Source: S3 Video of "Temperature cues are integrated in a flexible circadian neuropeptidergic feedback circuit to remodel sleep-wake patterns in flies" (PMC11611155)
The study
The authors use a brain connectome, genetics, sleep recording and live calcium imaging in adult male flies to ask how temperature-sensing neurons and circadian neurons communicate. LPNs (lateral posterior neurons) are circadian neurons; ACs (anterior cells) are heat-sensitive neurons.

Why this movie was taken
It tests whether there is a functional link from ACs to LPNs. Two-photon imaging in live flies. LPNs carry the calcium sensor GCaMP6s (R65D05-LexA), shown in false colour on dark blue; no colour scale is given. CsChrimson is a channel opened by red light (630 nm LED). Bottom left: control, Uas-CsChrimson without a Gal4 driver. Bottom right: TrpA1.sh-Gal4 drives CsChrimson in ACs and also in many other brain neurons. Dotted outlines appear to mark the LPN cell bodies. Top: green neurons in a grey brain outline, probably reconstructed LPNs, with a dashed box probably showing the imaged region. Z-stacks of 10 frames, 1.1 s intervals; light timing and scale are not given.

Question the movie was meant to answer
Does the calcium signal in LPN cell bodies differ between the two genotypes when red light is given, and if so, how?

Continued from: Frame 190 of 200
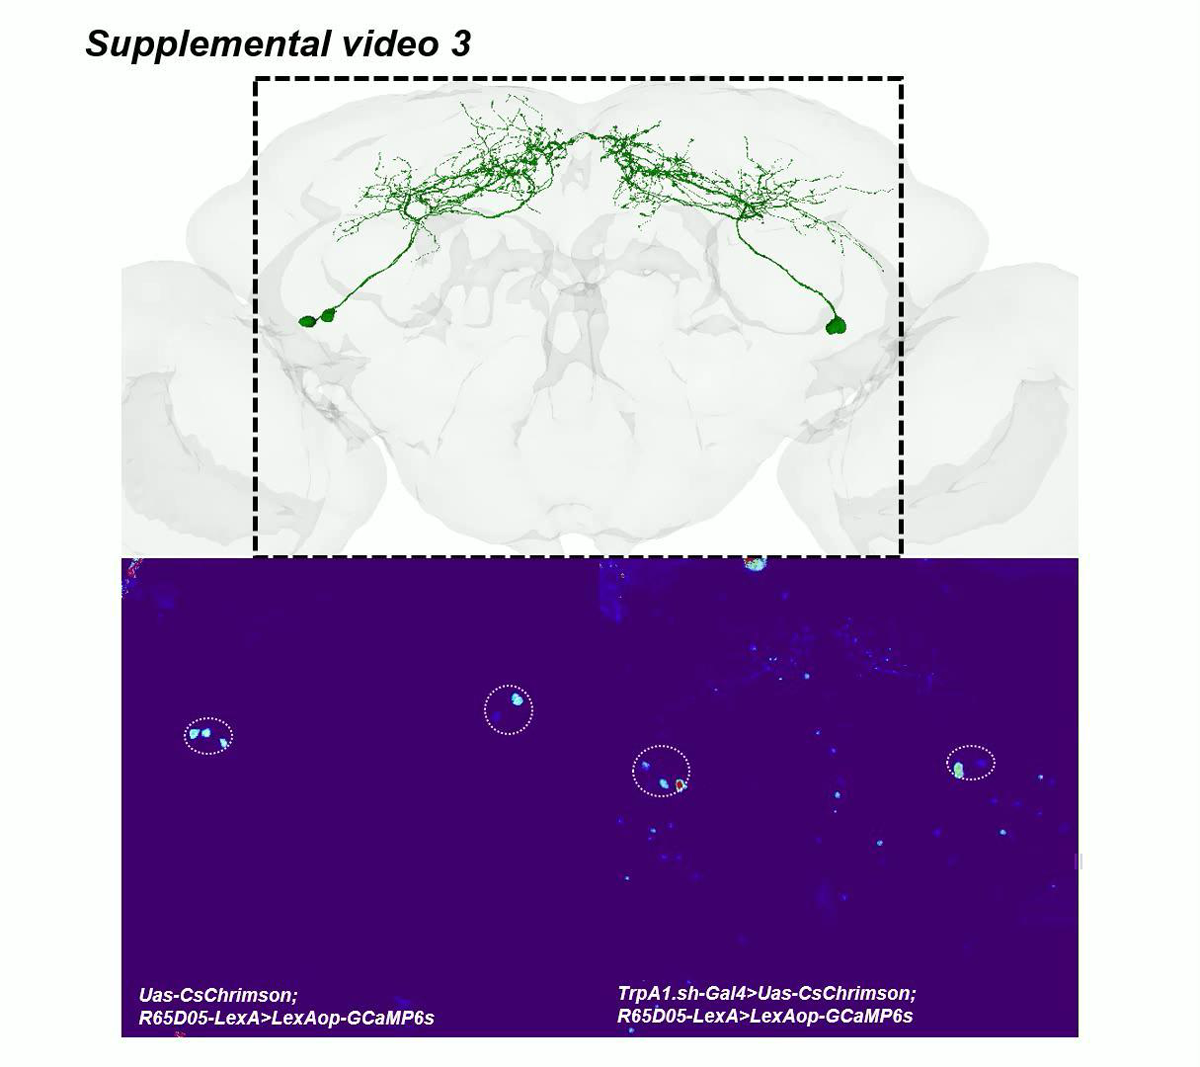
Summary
LPNs are circadian neurons with lateral cell bodies and dorsal arbors; here GCaMP6s reports their calcium while red light opens CsChrimson in TrpA1.sh neurons of the driver fly. The movie holds each recorded image for about ten frames: 20 images, five before the visible light, five with it and ten after, before the first image returns at frame 200. If 1.1 s separates stacks, the recording lasts about 22 s; if it separates the ten sections of a stack, about 220 s.

From frame 1 to 40, some driver-fly LPNs slowly dimmed while that brain shifted slightly, so drift probably contributed. At frame 50, when LED bands appear in both flies, the dim driver-fly LPNs brightened together and the arbor's detectable area tripled within one image. Probably TrpA1.sh neurons released transmitter that depolarised LPNs, directly or through other cells. The middle cell fell back by frame 60, while others held a partial signal until frame 99. When the band left the driver fly at frame 100, the arbor collapsed and cell bodies dimmed, reaching low levels in several by frame 110. LPNs then drifted separately, with no second joint rise. Control LPNs rose slightly under light, and most fell again as it ended.

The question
The movie answers this partly. LPN calcium differs between genotypes around the light: in the driver fly, dim LPNs and the arbor rise strongly together at frame 50, partly hold, and fall by frames 100–110. The control shows only a small step over the same period, clearest in one cell. This supports excitation by TrpA1.sh neurons.

The size is uncertain. Relative to frame 1, the weaker cell of the two-cell cluster and the arbor are clearly higher at frame 50; the dim cells of the other cluster mostly recover their earlier loss. The control step suggests stray light or a response to light itself, and a control fly in the study's S2 Video also brightens modestly under light. The driver brain shifts slightly as the light appears, the brightest cells saturate, and there is one fly per genotype. The driver cannot assign the effect to ACs or show a direct synapse; some studies also report it in LNd and s-LNv clock neurons (PMC5666710), which could relay the signal.

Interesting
1. Driver-fly LPNs respond for different durations: the middle cell fades by frame 60, while its outer neighbour and the weaker cell opposite remain raised to frame 99. The brain hardly moves sideways meanwhile, so LPNs may differ in TrpA1.sh input or excitability. Confidence is moderate for the difference, low for its cause. Repeated light pulses with a calcium-independent red reference in each LPN would test it.

2. Control LPNs show two behaviours: most cells step up slightly with the light and fall as it ends, while the brightest swings on its own. The weaker cell beside it begins its long fade as the light ends and is almost gone by frame 140. Stray light, red-light input or spontaneous activity could contribute. Confidence is moderate for the signal changes, low for their cause. Imaging with the LED on but the scanning laser off, and dark recordings with motion correction, would separate them.

3. The driver-fly arbor vanishes within one image at frame 100, then regains scattered bright points without visible light but never its pre-light extent. LPNs may undergo suppression after the drive ends; loss of stray light, bleaching or a focus change could look the same. Confidence is low. Faster volumetric imaging of arbor and somata, plus voltage recording at light offset, would distinguish them.

